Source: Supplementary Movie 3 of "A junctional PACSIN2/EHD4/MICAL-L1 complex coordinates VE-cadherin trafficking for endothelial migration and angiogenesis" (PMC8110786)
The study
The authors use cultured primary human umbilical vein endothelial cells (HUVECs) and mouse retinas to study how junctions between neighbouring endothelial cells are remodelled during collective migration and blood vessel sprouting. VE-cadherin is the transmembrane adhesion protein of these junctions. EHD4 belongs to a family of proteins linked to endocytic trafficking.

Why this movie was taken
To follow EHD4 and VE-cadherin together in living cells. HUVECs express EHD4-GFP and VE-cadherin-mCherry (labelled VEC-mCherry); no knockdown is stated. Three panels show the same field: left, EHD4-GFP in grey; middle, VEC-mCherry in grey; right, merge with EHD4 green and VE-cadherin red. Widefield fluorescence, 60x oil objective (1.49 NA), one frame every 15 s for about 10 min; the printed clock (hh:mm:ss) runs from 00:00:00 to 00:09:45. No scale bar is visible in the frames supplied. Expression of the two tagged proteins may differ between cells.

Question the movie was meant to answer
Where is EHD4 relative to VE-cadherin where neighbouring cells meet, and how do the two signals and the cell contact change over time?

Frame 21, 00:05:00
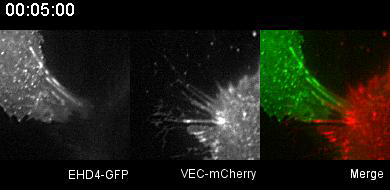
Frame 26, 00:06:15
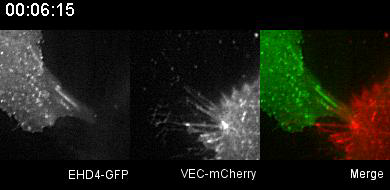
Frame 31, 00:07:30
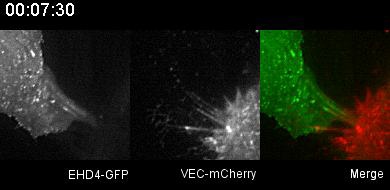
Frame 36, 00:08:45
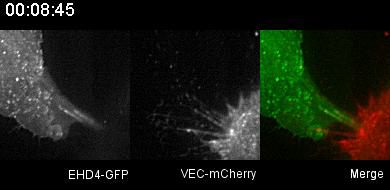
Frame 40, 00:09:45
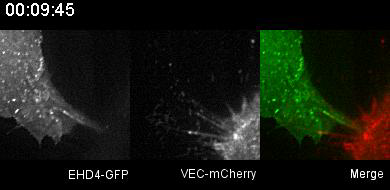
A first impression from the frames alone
EHD4 leaves and returns to strand ends that themselves persist. Two bright EHD4 segments at 06:15-06:30 shorten, are nearly gone around 07:00-07:30, then return as a bright rear-end spot at 07:45-08:15 and a stronger line at 09:15. The VE-cadherin strands remain visible throughout, and EHD4 puncta in the cell body stay sharp, so strand loss or a focus change explains this poorly. EHD proteins are known to be ATP-dependent membrane coats. The inference is that the coat around a junction end is dynamic, with repeated assembly over one to two minutes. The loss coincides with the lower lobe spreading over the second contact (06:45-07:30), so load shifting between the two contacts might release EHD4 from the arm. With only one loss and recovery plus smaller changes, a true cycle is not established.

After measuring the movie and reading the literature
EHD4 fades and returns on one strand
On one of two adhesion strands followed between two blood-vessel cells, the membrane protein EHD4 faded and came back twice within about three minutes while the body of the cadherin strand stayed visible; the cause is untested.

Needed but impossible here: a membrane marker, a z-stack, a second EHD4-labelled junction and an ATPase mutant. The finding therefore rests on one strand in one cell.

A follower endothelial cell expressing EHD4-GFP is drawn into a tapered arm, and EHD4 marks the rear ends of the VE-cadherin strands that hold it to its neighbour. The first reader saw two EHD4 marks fade and return. Followed separately, the upper one slides forward and fades with small flickers. The lower one does return: from 95 grey levels to about 31 (06:45-07:15), back to 108 by 07:45, down to 49 at 08:30, and up to about 140 by 09:30. Both drops exceed every one of 112 steps on nearby off-strand paths. So 1 of 2 lines shows 2 losses and 2 recoveries.

Focus alone is unlikely. Line width is constant, sharpness in the cell body does not follow the line, and at the first drop the neighbouring line is still bright. It is not excluded: both lines are low at 07:15, and at 08:30 a reference speck and the body puncta dim as well. The two lines move oppositely in only 7 of 14 steps, so independence is not shown.

The VE-cadherin strand persists in its body, but its last micron weakens and moves forward at the first loss. That loss may be ordinary junction turnover, as in the paper's scheme. The second has no such partner change. EHD4 in the arm as a whole is level through the first dip, as exchange with surrounding membrane would give, but falls at the second. Assembly of a coat, ATP dependence and a true cycle are untested.

Load moving to the second contact is not supported: the lobe's largest step accompanies recovery, and the second dip comes at its plateau. EHD4 also fails to follow the speed of the strand's rear end, although tracking there is poor late on.

The paper uses this movie for recruitment only, printing frames to 03:00; Figs. 4 and 5 and Supplementary Fig. 4 are fixed or biochemical. Its partner PACSIN2 was already reported to be non-constitutive at these ends, with a residency of 180 s. In Movie 2 PACSIN2 leaves a persisting strand and does not return. What is left as new is EHD4 returning to the same strand.

Verdict: a probably real, single-strand case of minute-scale turnover, of a kind expected from EHD4's partner. Kymographs over many strands with a membrane marker would decide it.

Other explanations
1. Trafficking removes the old rear segment and a new EHD4 assembly forms at the new end (about 22%). For dip 1: VE-cadherin rear signal drops by more than half and the end moves ~1 µm forward; Fig. 8 draws EHD4 leaving with the internalized tubule. Against: no matching VE-cadherin change at dip 2; no departing vesicle was tracked.
2. Local focus, height or membrane folding (about 18%). For: widefield, no membrane marker, both lines low at f30, and both lines, speck and body p98 down at f35. Against: A unchanged at f29, constant width, sharpness flat and uncorrelated with B. A fold confined to B cannot be excluded.
3. Load shift to the second contact (under 5%). For: the lower lobe does spread, 626 to 968 px f28-33, and over the whole series lobe area and B rise together (rho 0.75), the opposite sign to 'spreading releases EHD4'. Against: largest step (687 to 816) falls in recovery; dip 2 falls at the plateau; steps do not correlate (rho 0.27, p 0.26). Force was not measured.
4. Noise or splicing (about 2%): excluded by the off-strand steps and no repeated frames.
5. An EHD4 vesicle lying on the end: a punctum is near at f31-32; low, not excluded for f32.

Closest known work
Nearest: PMC4947187 (opened; Dorland 2016): PACSIN2 at the same trailing ends is 'highly dynamic; its presence at junctions is not constitutive', higher on faster junctions. Same: place, reversibility, and EHD4's binding partner. Left as new: this is EHD4, and it returns to the same strand, twice; I found no such trace in the passages read.
PMC13404086 (opened; 2026): live residency of PACSIN2 180 s, BIN1 67 s, SNX9 60 s; PACSIN2 signal drops as SNX9 arrives; BIN1 spikes with shortening. EHD4 only in fixed cells in the passages read.
PMC9741607 (opened): EHD4 filaments and a proposed ATP-hydrolysis timer for disassembly; in vitro, cell test stated as lacking.
PMC8110786 (opened; source).
PMC6119192 (not opened; abstract): oscillating junction-based lamellipodia, a different structure.

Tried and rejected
Load shift: rejected on timing. EHD4 following VE-cadherin rear level: rho -0.54 over the series, 0.32 step to step, p 0.18. EHD4 following rear-end speed: rho 0.05. Antiphase or independence of A and B: 7 of 14 opposite steps, dropped. Conserved arm total at both dips: holds for dip 1 only, dropped for dip 2. Arm-edge gradient as focus measure: falls from 0.40 (f29) to 0.23 (f30) and stays low while B recovers; it changes with arm shape and is not relied on. VE-cadherin-channel sharpness declines steadily, 0.62 to 0.46, with no dip at f29-30 and a small low at f34. Return in the PACSIN2 movie: not seen; late frames confounded by bright vesicles.

